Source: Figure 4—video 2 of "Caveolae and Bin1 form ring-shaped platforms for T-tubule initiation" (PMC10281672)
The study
The authors ask how T-tubules, the plasma membrane invaginations that muscle uses for excitation-contraction coupling, begin to form, and what caveolae (small plasma membrane pits) and the membrane-bending protein Bin1 do in this. They use cultured human and mouse myotubes, with super-resolution light microscopy and electron microscopy.

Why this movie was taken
Most of the other images are of fixed cells, so live imaging was added to follow the structures over time. Living human myotubes, differentiated for 7 to 9 days, stably express caveolin-3 (a muscle caveola protein) fused to GFP (green, the only channel). The view is a small area of the myotube surface in a single panel, with no drug or mutation stated. Spinning-disk microscope with a super-resolution module, 100x objective, 37 °C, one frame every 10 s; no clock is printed, and the file contains repeated frames. Scale bar 1 µm.

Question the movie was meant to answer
How do Cav3-GFP-labelled structures at the myotube surface change in shape, brightness and position over time?

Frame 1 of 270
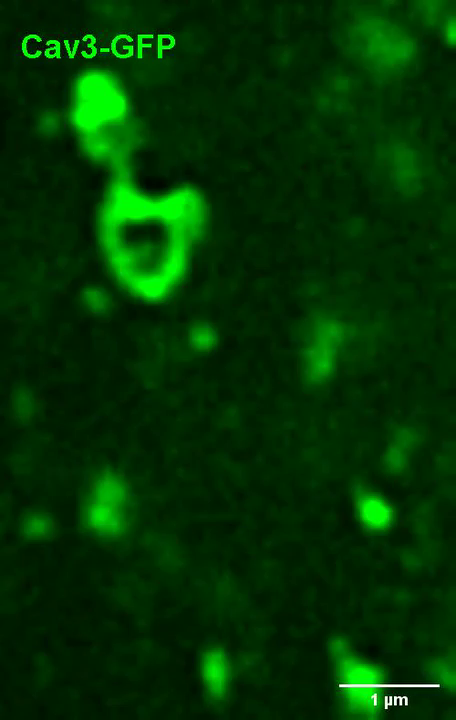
The myotube surface is building the machinery that will carry excitation inward. In mature muscle, T-tubules, which are invaginations of the plasma membrane, bring the action potential to voltage sensors facing the sarcoplasmic reticulum, triggering calcium release and contraction. How they start is the question here. From other work, caveolin-3 oligomerises in cholesterol-rich membrane and, with cavins, shapes caveolae about 60–80 nm wide, while Bin1 bends membrane into tubes. Cav3-GFP reports only the caveolin part; Bin1 and any tubule are unlabelled.

At this moment the myotube has sorted Cav3 very unevenly. Much of it lies in scattered spots of roughly 0.3 µm, too coarse to tell a single caveola from a small cluster. One assembly is far larger: a closed ring about 1 µm across with a Cav3-poor centre, joined by a thin, weaker bridge to a dense patch. A ring this wide cannot be one caveola; it is probably many caveolae lined up around a membrane domain, perhaps a platform for tubule formation, though an optical section through a Cav3-coated vacuole or invagination could look similar. The following frames can test whether the ring is stable, remodels, or exchanges material with the patch and nearby spots.

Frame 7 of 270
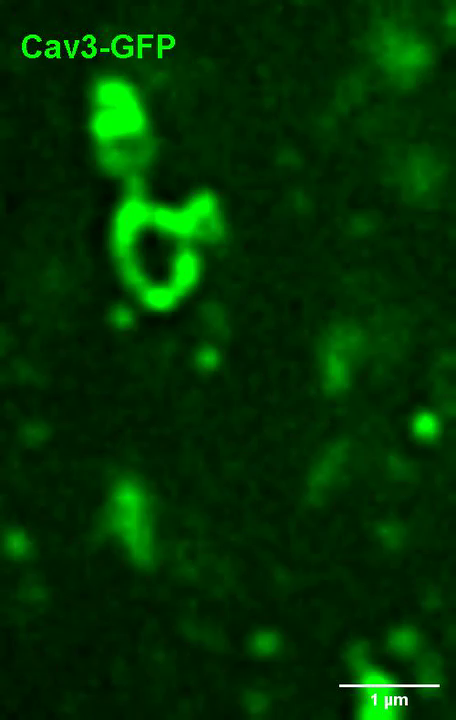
The myotube keeps the large Cav3 assembly together while rearranging its wall. The ring and its bridged patch stay joined and shift slightly in the same direction as neighbouring spots, so that movement is mostly drift of the cell or stage. Within the ring, Cav3 has become discontinuous: one side has thinned to a faint link just below a corner that now projects as a short spur, and the rest of the rim looks segmented. This fits a rim built of separate caveolar clusters that can slide or part, more than one rigid coat, though a small focus change could also thin one side.

Smaller Cav3 structures behave in two ways. The two spots beside the ring roughly keep their places, as if anchored at the membrane, while several distant ones vanish or appear elsewhere. Those may be mobile vesicles or clusters leaving the optical section; the sampling is too sparse to match them one to one. No spot is seen fusing with the ring.

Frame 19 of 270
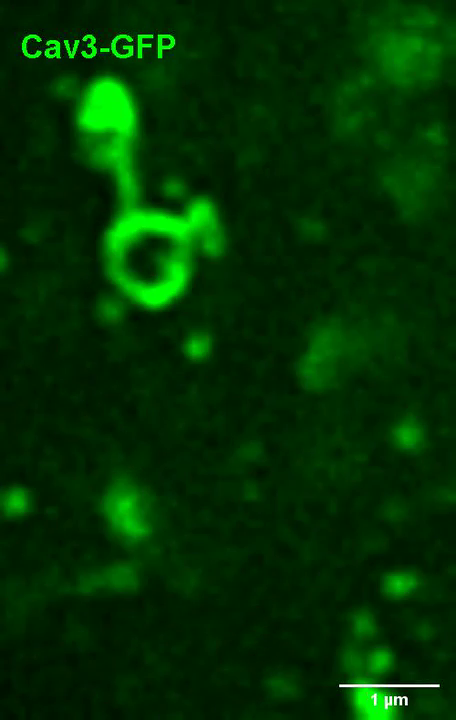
The myotube re-closes the ring's Cav3 wall and rounds it up, so the thin side in the last note was a temporary state, not the start of the ring breaking open. The rim is first continuous but pointed, then nearly circular, with the spur still attached at its corner. Caveolar clusters spreading along a pliable membrane and relaxing under tension could do this, though part of the wall returning to focus could also fill the gap.

The link to the dense patch also changes: it now runs as a narrow, longer strand along one edge of the patch, whose bright part has become more compact. That suggests a flexible, perhaps tubular membrane connection, but with only Cav3 labelled, a row of caveolae would look the same.

A small Cav3 spot appears at the spur and then lies apart from it, above the ring. Budding is possible, but so is a passing vesicle. The spot under the ring fades and returns, probably by moving through the focal plane.

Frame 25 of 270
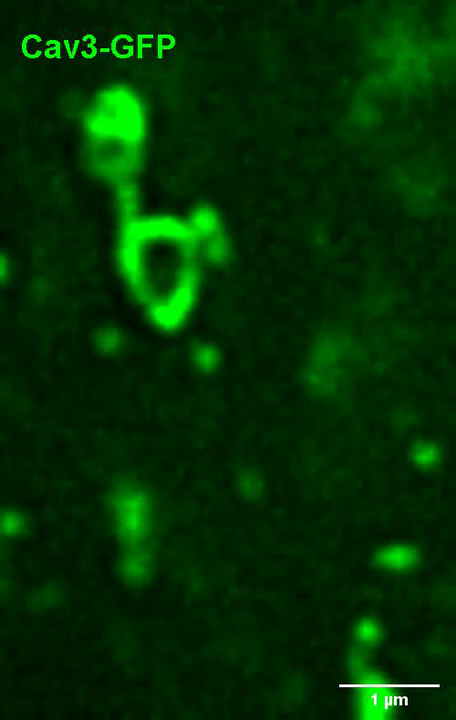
The myotube deforms the Cav3 ring without breaking it. From nearly circular it becomes a narrower, longer teardrop, with its far end drawn out and dense in Cav3. That end moves farther than the bridge side, so drift alone does not explain the change. The rim probably lies on pliable membrane pulled by cortical actin or motors, or by local tension, although tilt through the focal plane could also make it look narrower.

The dense patch now shows a Cav3-poor centre in its weaker half, making a second, smaller ring, and the strand meets its base. This revises the earlier picture of a strand running along the edge of a solid patch: the assembly looks more like two linked rings of different size. Cav3-coated membrane may therefore organise repeatedly into rings, though whether this one just opened or came into focus is unclear.

The spur stays attached and looks more beaded, as expected for joined caveolar clusters. The small spot near it is gone, leaving budding unsupported.

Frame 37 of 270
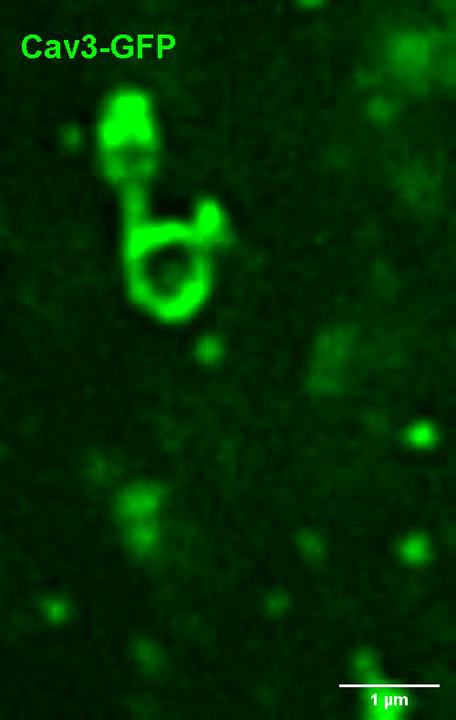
The myotube lets the stretched Cav3 ring relax back toward a circle, so the teardrop was a reversible deformation and not a tubule growing out. The rim widens first while its far end stays pointed. The point then flattens, and the dense Cav3 there becomes a broader arc along the adjoining wall. Local pull easing on pliable membrane, with caveolar clusters spreading along it, would explain this order, though a change in tilt could contribute.

Faint Cav3 signal now lies inside the ring. It may come from the floor or wall of a cup-like invagination, but out-of-focus light could give the same haze.

The bridge and the smaller ring's Cav3-poor centre persist, which makes the two-ring arrangement less likely to be a momentary focus effect. The spur stays attached but condenses from two beads into one bright knob as its outer bead fades. Of the two neighbouring spots, one fades away while the other stays, so only the latter still looks anchored.

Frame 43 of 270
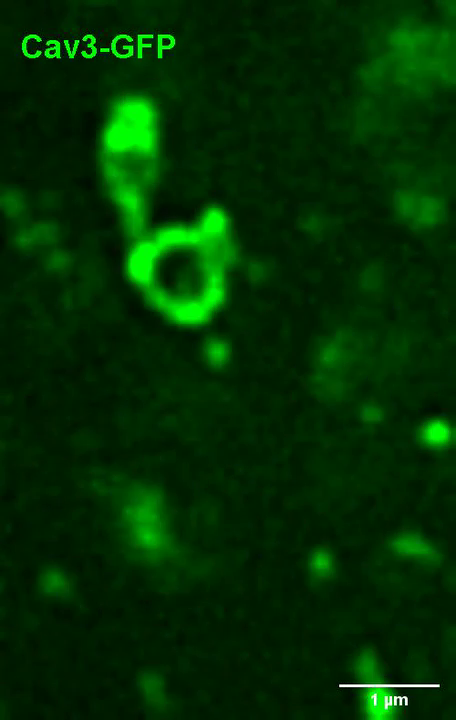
The myotube redistributes Cav3 around the ring without dismantling it. The broad dense arc beside the bridge is replaced by a compact bulge at the bridge corner, set off by a slight notch from the next segment. The wall below the spur becomes wider and weaker, while the rest of the rim stays closed and looks beaded. Caveolar clusters sliding along the rim and bunching up would explain this more simply than new Cav3 arriving, since no spot is seen joining, though a local fold or tilt of the membrane could also brighten the corner.

The bridge flexes as the ring shifts more than the dense patch. It now slants, and the smaller ring's base funnels into it, weakening where it meets the large ring. This supports a pliable connection, but not specifically a hollow tubule.

The spur's knob shrinks yet stays attached. The spot beneath the ring persists, consistent with anchoring, while fainter distant spots again turn over.

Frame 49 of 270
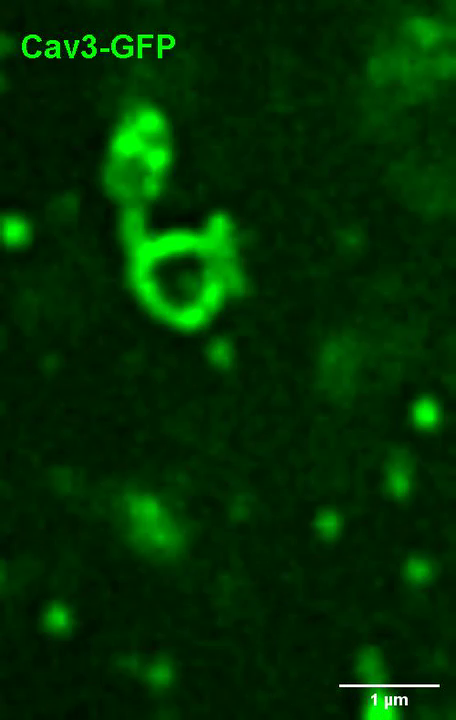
The myotube spreads Cav3 out along the large ring while the dense patch resolves into separate clusters. The bulge at the bridge corner disappears and that wall becomes smoother and more even, so the bunching was temporary. This is consistent with clusters sliding back along the rim, though some Cav3 could have left or moved out of focus. The change took one 10 s step, which favours rearrangement of existing membrane and protein over new synthesis.

The dense patch now shows several spots, similar in size to the isolated ones nearby, along one side of a hazy, Cav3-poor area. Its total Cav3 signal hardly changes, which fits regrouping more than loss, but the patch had been bright enough to saturate the image, so some clusters may have been there already, hidden. Either way this supports a clustered coat and a second, incomplete ring. The bridge is now a nearly even-width strand running straight into the large ring's wall, suggesting continuous membrane, but a lumen remains unproven.

The spur weakens but stays attached, and a faint flap of Cav3 extends from the wall below it. The anchored spot persists; a bright spot appearing beside the assembly cannot be traced to it.

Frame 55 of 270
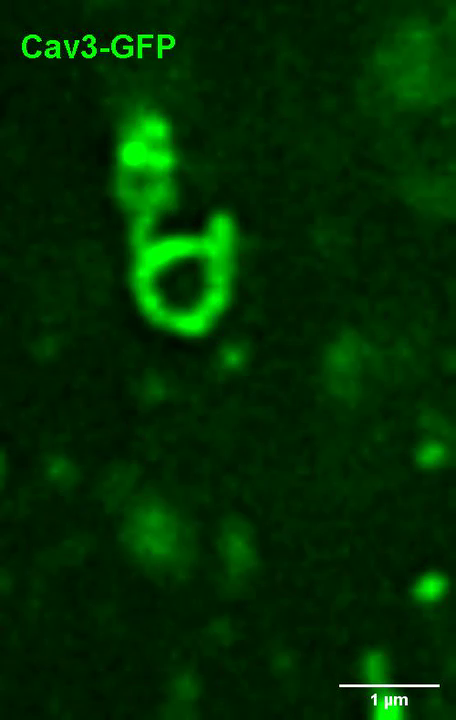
The myotube pulls the loose side of the large Cav3 ring back into a compact wall, so the flap was a transient state and not a new outgrowth. As the flap disappears, the wall below the spur becomes narrow, bright and continuous, and the faint signal inside the ring weakens. A sloping strip of Cav3-coated membrane turning upright would explain both, although sideways gathering of caveolar clusters or a focus change remains possible.

The spur brightens again and now runs straight on from that wall, so it looks more like an extension of the rim's membrane than a separate attached cluster. No growth trend is established.

The smaller ring shows a tighter Cav3-poor centre with a weak but nearly complete rim, which strengthens the two-ring reading, while its adjoining clusters regroup around one dominant spot. The bridge thins but holds. The spot beneath the large ring persists, dimmer; the bright one beside the assembly is gone without visibly joining it, so it was probably mobile.

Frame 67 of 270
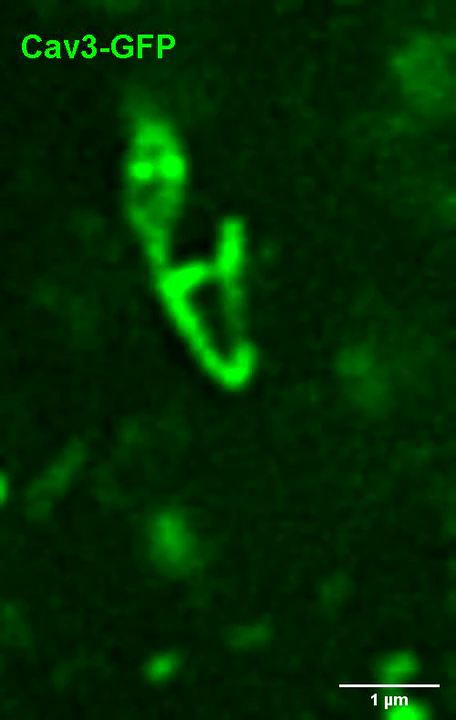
The myotube pulls the large Cav3 ring into a narrow triangle, a second and stronger stretch like the earlier teardrop. The ring stays rounded at first, then deforms abruptly, probably within one 10 s step. Its far end advances about half a micrometre while the spur barely moves, so drift cannot explain it. Straight walls meeting at corners suggest membrane under tension between attachment points, perhaps pulled by cortical actin or motors.

The bridge straightens, and the smaller ring tapers into it, as if pull passes through connected membrane, although only Cav3 is labelled. The wall below the spur thins strongly but keeps a faint link, while the far end forms a dense hook. Clusters may have been spread apart there, or that wall may have tilted out of focus.

The tip now reaches where the supposedly anchored spot lay, and the spot is no longer separate. It may have been contacted, incorporated or lost from focus; fusion is not shown. In the dense patch, two prominent clusters now sit side by side.

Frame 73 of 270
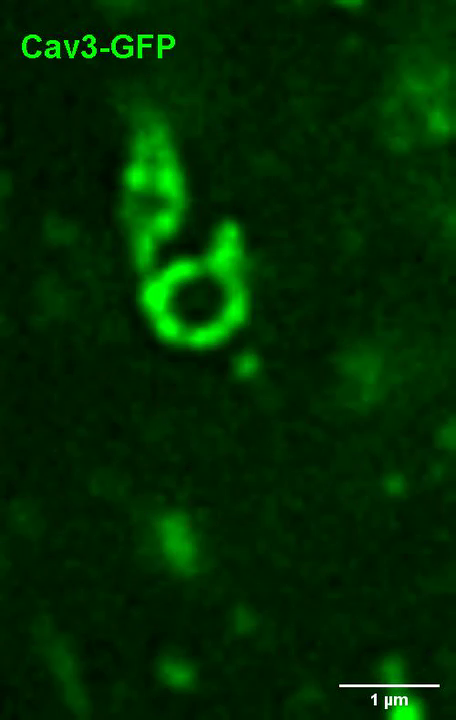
The myotube lets the large Cav3 ring spring back from a tight triangle to a near circle, apparently within a single 10 s step. The far end retracts while the contour of the rim stays roughly the same length, so the same membrane probably changes shape as a pull is released. The dense hook disperses and the thinned wall below the spur refills, leaving a closed, beaded rim. Caveolar clusters spreading back along it would explain this, though that wall may partly have returned to focus.

A Cav3 spot reappears just beyond the ring, close to where the stretched tip had reached. This argues against lasting incorporation of the anchored spot. The tip may have been transiently tethered there, but a fragment left behind by the tip would look the same.

The smaller ring's Cav3-poor centre becomes clearer as its two prominent clusters dim and another cluster stands out near its base. The bridge weakens at the large ring but still reaches it, and the spur shortens yet stays attached.

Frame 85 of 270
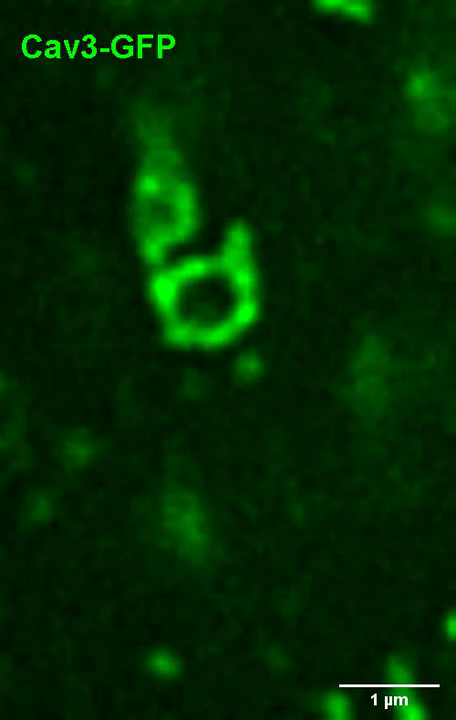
The myotube first lets the large Cav3 ring settle into a smooth, nearly circular rim, then reshapes it into a polygon with flattened sides and beaded corners. Even Cav3 spread around a circle fits membrane at low tension after the recoil. The later corners suggest renewed pull at a few points, or stiffer caveolar clusters joined by more flexible stretches, though a small focus change could also sharpen the beads. The rim stays closed throughout, and the spur shortens, then lengthens again in line with the wall below it, so it fluctuates without net growth.

While the ring is circular, a faint, straight Cav3-labelled process over 1 µm long shows below the neighbouring spot, and is gone one 10 s step later. It is probably a slender tubule passing through the focal plane, and it has no visible link to the ring.

The smaller ring surrounds a clear Cav3-poor centre but still merges into haze beyond it, which is fading, probably by leaving focus or dispersing. It sits slightly nearer the large ring, and the bridge is shorter with a bead at its base, consistent with a flexible link.

The spot beyond the ring dims but holds its place while the ring shifts, favouring a separate anchored structure over a fragment left by the stretched tip.

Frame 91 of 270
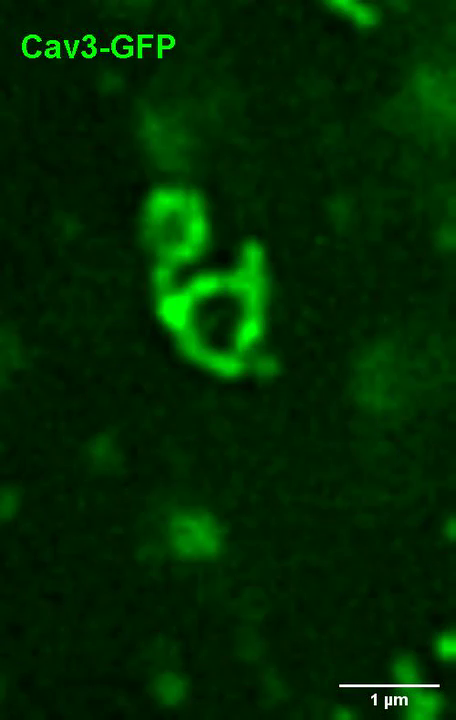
The myotube pulls the large Cav3 ring out again, this time toward the spot beyond its far end. The flat-sided polygon becomes a narrower, tapered loop, and its far wall moves farther than the spur or smaller ring, so shared drift explains only part of the shift. The tip now meets the spot through a faint Cav3 link. Repeated stretching toward this neighbour supports a transient tether or attachment there, but close apposition could look the same, and fusion is not shown.

The rim is weakest beside that contact, where the wall below the spur ends in a dense cluster that barely joins the tip. Cav3 also concentrates into a wedge at the bridge corner, consistent with clusters bunching where membrane is pulled, though tilt could contribute.

The smaller ring is now sharper, closed and separate from the fading haze beyond it. Its bridge lengthens into a narrow strand without breaking, again indicating a flexible connection.

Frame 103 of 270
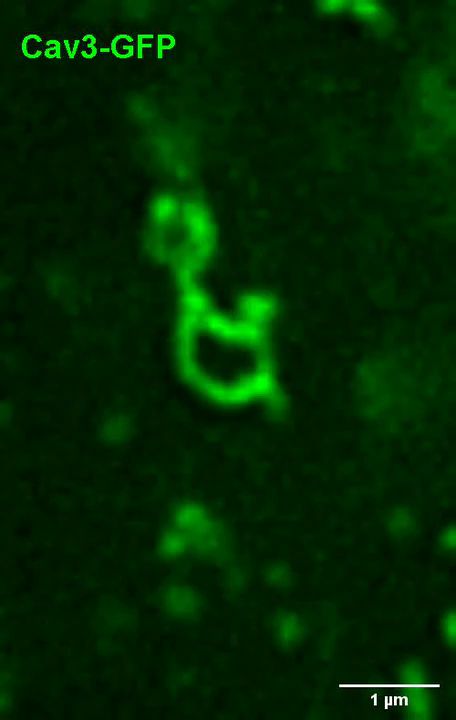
The myotube first rounds up the large Cav3 ring and refills its weak wall, then abruptly pulls the whole ring away from the smaller one. The ring shifts about 0.4 µm in one 10 s step while the smaller ring and a nearby faint spot each move less than 0.1 µm, so drift cannot explain it. The bridge straightens into a taut strand that forks into two walls of the large ring, and the dense wedge at that corner disappears. Membrane gathered there may have been drawn out under tension, spreading its caveolar clusters, though tilt could contribute. The wall facing the smaller ring buckles inward and the spur collapses to a knob, as expected for pliable membrane, with no sign of tubule elongation.

The spot at the far end now travels with the ring and meets it as a tapered tail. This weakens the earlier idea of a fixed anchor: it is more likely a mobile, attached Cav3 cluster, perhaps where the pull acts. Fusion remains unproven.

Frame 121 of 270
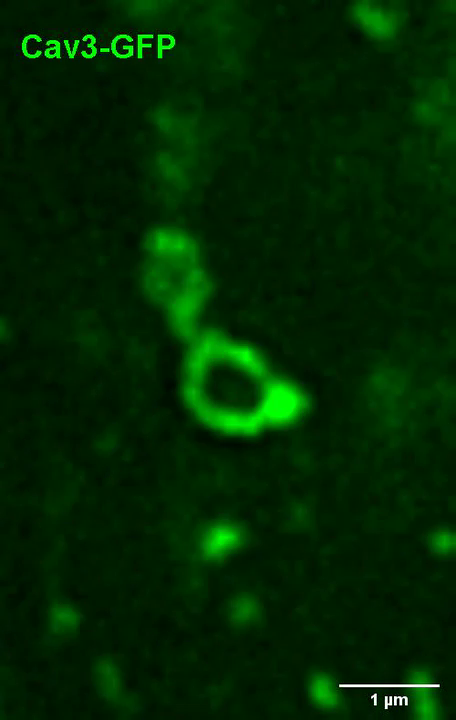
The myotube releases the tension on the large ring and gathers Cav3 into one dense domain on its rim. First the buckled wall springs outward and the ring rounds up, while a thick, bright arc replaces most of the spur's knob. A short stub still marks the spur's place for one more image and then is gone, so the spur probably folded back into the rim. In the last 10 s step a much brighter knob projects farther around the ring, leaving the arc thinner. Clusters sliding along the rim are the simplest explanation, since the assembly's total Cav3 barely changes, though rotation or tilt of the ring could contribute.

The far-end spot first separates from the ring, so the attachment I inferred was transient at most. It is then no longer distinct, and the knob sits at its last position. Contact or merging is possible, but so faint a spot could not supply all that Cav3.

The smaller ring follows the large one and blurs, its bridge shortening, then narrowing to a weak contact. Below, a loose group of clusters briefly forms a small arc, then a compact spot, suggesting that curved Cav3 arrangements also form elsewhere.

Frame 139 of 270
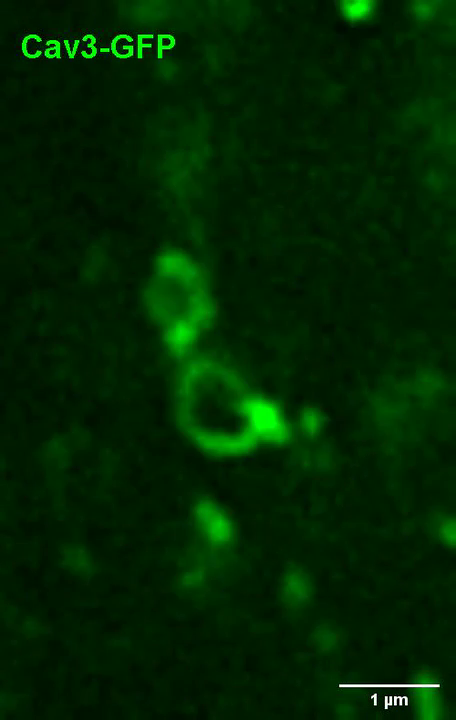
The myotube keeps the Cav3-rich knob on the large ring while the rest of the rim thins. First the wall facing the smaller ring fades almost to a gap, as the knob draws back about 0.2 µm and trails a faint tail. The rim then closes again as a thin loop with haze inside, so the gap was temporary. Clusters gathering at the knob could deplete the rim, but overall dimming suggests part of the membrane also tilts or leaves focus.

The tail becomes a separate spot, nearly stationary about 0.5 µm from the knob. This could be Cav3 membrane pinching off, but the earlier far-end spot, hidden against the knob and then uncovered, explains it equally well and makes merging less likely. The knob finally stretches both into the ring and outward, perhaps as a fold or row of clusters.

The smaller ring blurs, then sharpens with a dense bead at its base. Its bridge shrinks to a faint contact, but lasting separation is not shown.

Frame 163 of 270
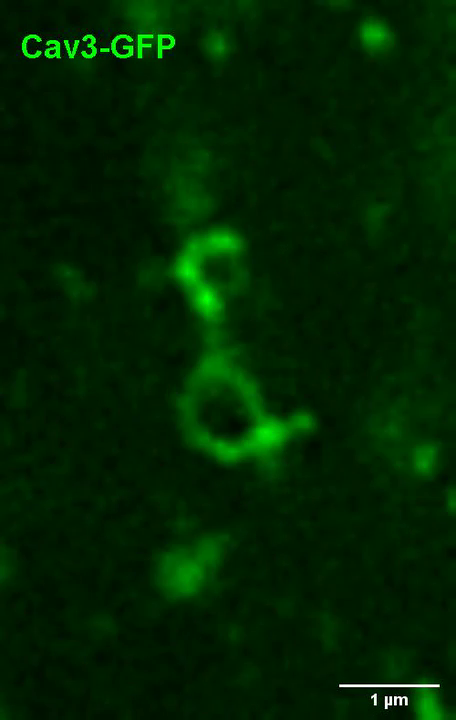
The myotube disperses the Cav3-rich knob and links the large ring to the spot beside it. The knob first flattens into a bright bar along the rim, then vanishes abruptly, probably within one 10 s step, as Cav3 spreads along the adjoining arc and a thin strand reaches the spot. Unfolding of bunched membrane would explain this order, though tilt or loss of some Cav3 from focus could contribute. The spot has hardly moved, so the strand bridged an existing gap more than it grew a new tip. The resulting beaded stalk, about 0.4 µm long, lasts through the remaining frames. This makes completed pinching-off less likely; a faint link may have been there earlier, but a hollow tubule is not shown.

The weak contact between the rings also thickens, then draws out into a narrow strand as they separate, so it was not detaching. The smaller ring goes from a hazy teardrop to a beaded, open C, suggesting clustered Cav3 on a tilting or remodelling rim.

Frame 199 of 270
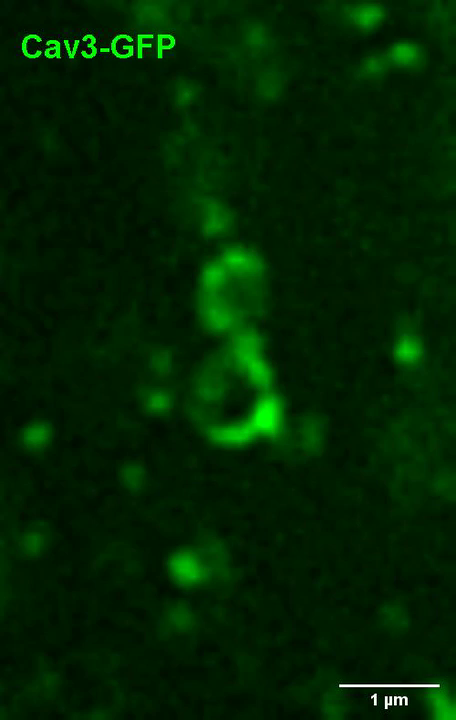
The myotube keeps both Cav3 rings but loses the stalk, so that link was not a stable tubule. The stalk first thickens, then forks as a second short branch appears below it. After that its Cav3 shifts between the branches, rebuilds as a beaded chain, and finally fades to a faint patch beside the ring. Meanwhile the rim at its base condenses again into a bright knob. Clusters retracting onto the rim could explain both, but a stalk swinging out of focus would look similar, so severing is not shown.

The rings also draw about 0.4 µm closer together. The narrow bridge becomes a short, dense strand continuous with one wall of the large ring, while the opposite wall fades and a weak spot appears inside. Relaxation of a flexible link, with clusters gathering along one side, fits this, though the ring probably also tilts. The smaller ring closes from an open C into a rounder, hazier loop, so its gap was temporary. A separate cluster now sits at its far side, without a clear link.

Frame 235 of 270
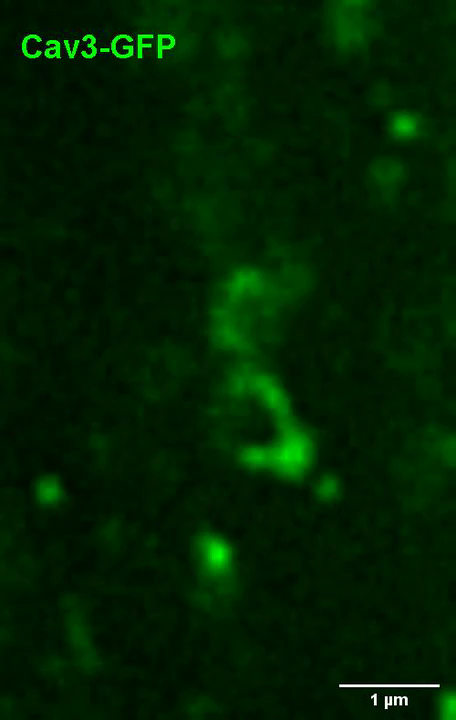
The myotube leaves Cav3 concentrated on one side of the large ring as the opposite wall fades. The rim first closes into a clear teardrop, then that wall weakens stepwise until a bright hook with a dense knob remains. The smaller ring also dims and opens into a hazy C, and the bridge, briefly a beaded strand running into the knob-side wall, fades to a faint contact. Compact spots nearby stay sharp, so general bleaching or defocus is unlikely. Probably the assembly tilts or sinks locally, though real loss of Cav3 from the rims is possible; disassembly is not shown.

The stalk's apparent loss was premature: its spot repeatedly touches the knob, rejoins it through a short stalk, then lies apart. That fits a flexible or intermittent contact, not steady tubule growth.

Below the ring, a three-lobed group of clusters spreads into a V, then compacts into one bright spot. Caveolar clusters can evidently gather and regroup within tens of seconds, though reorientation could contribute.

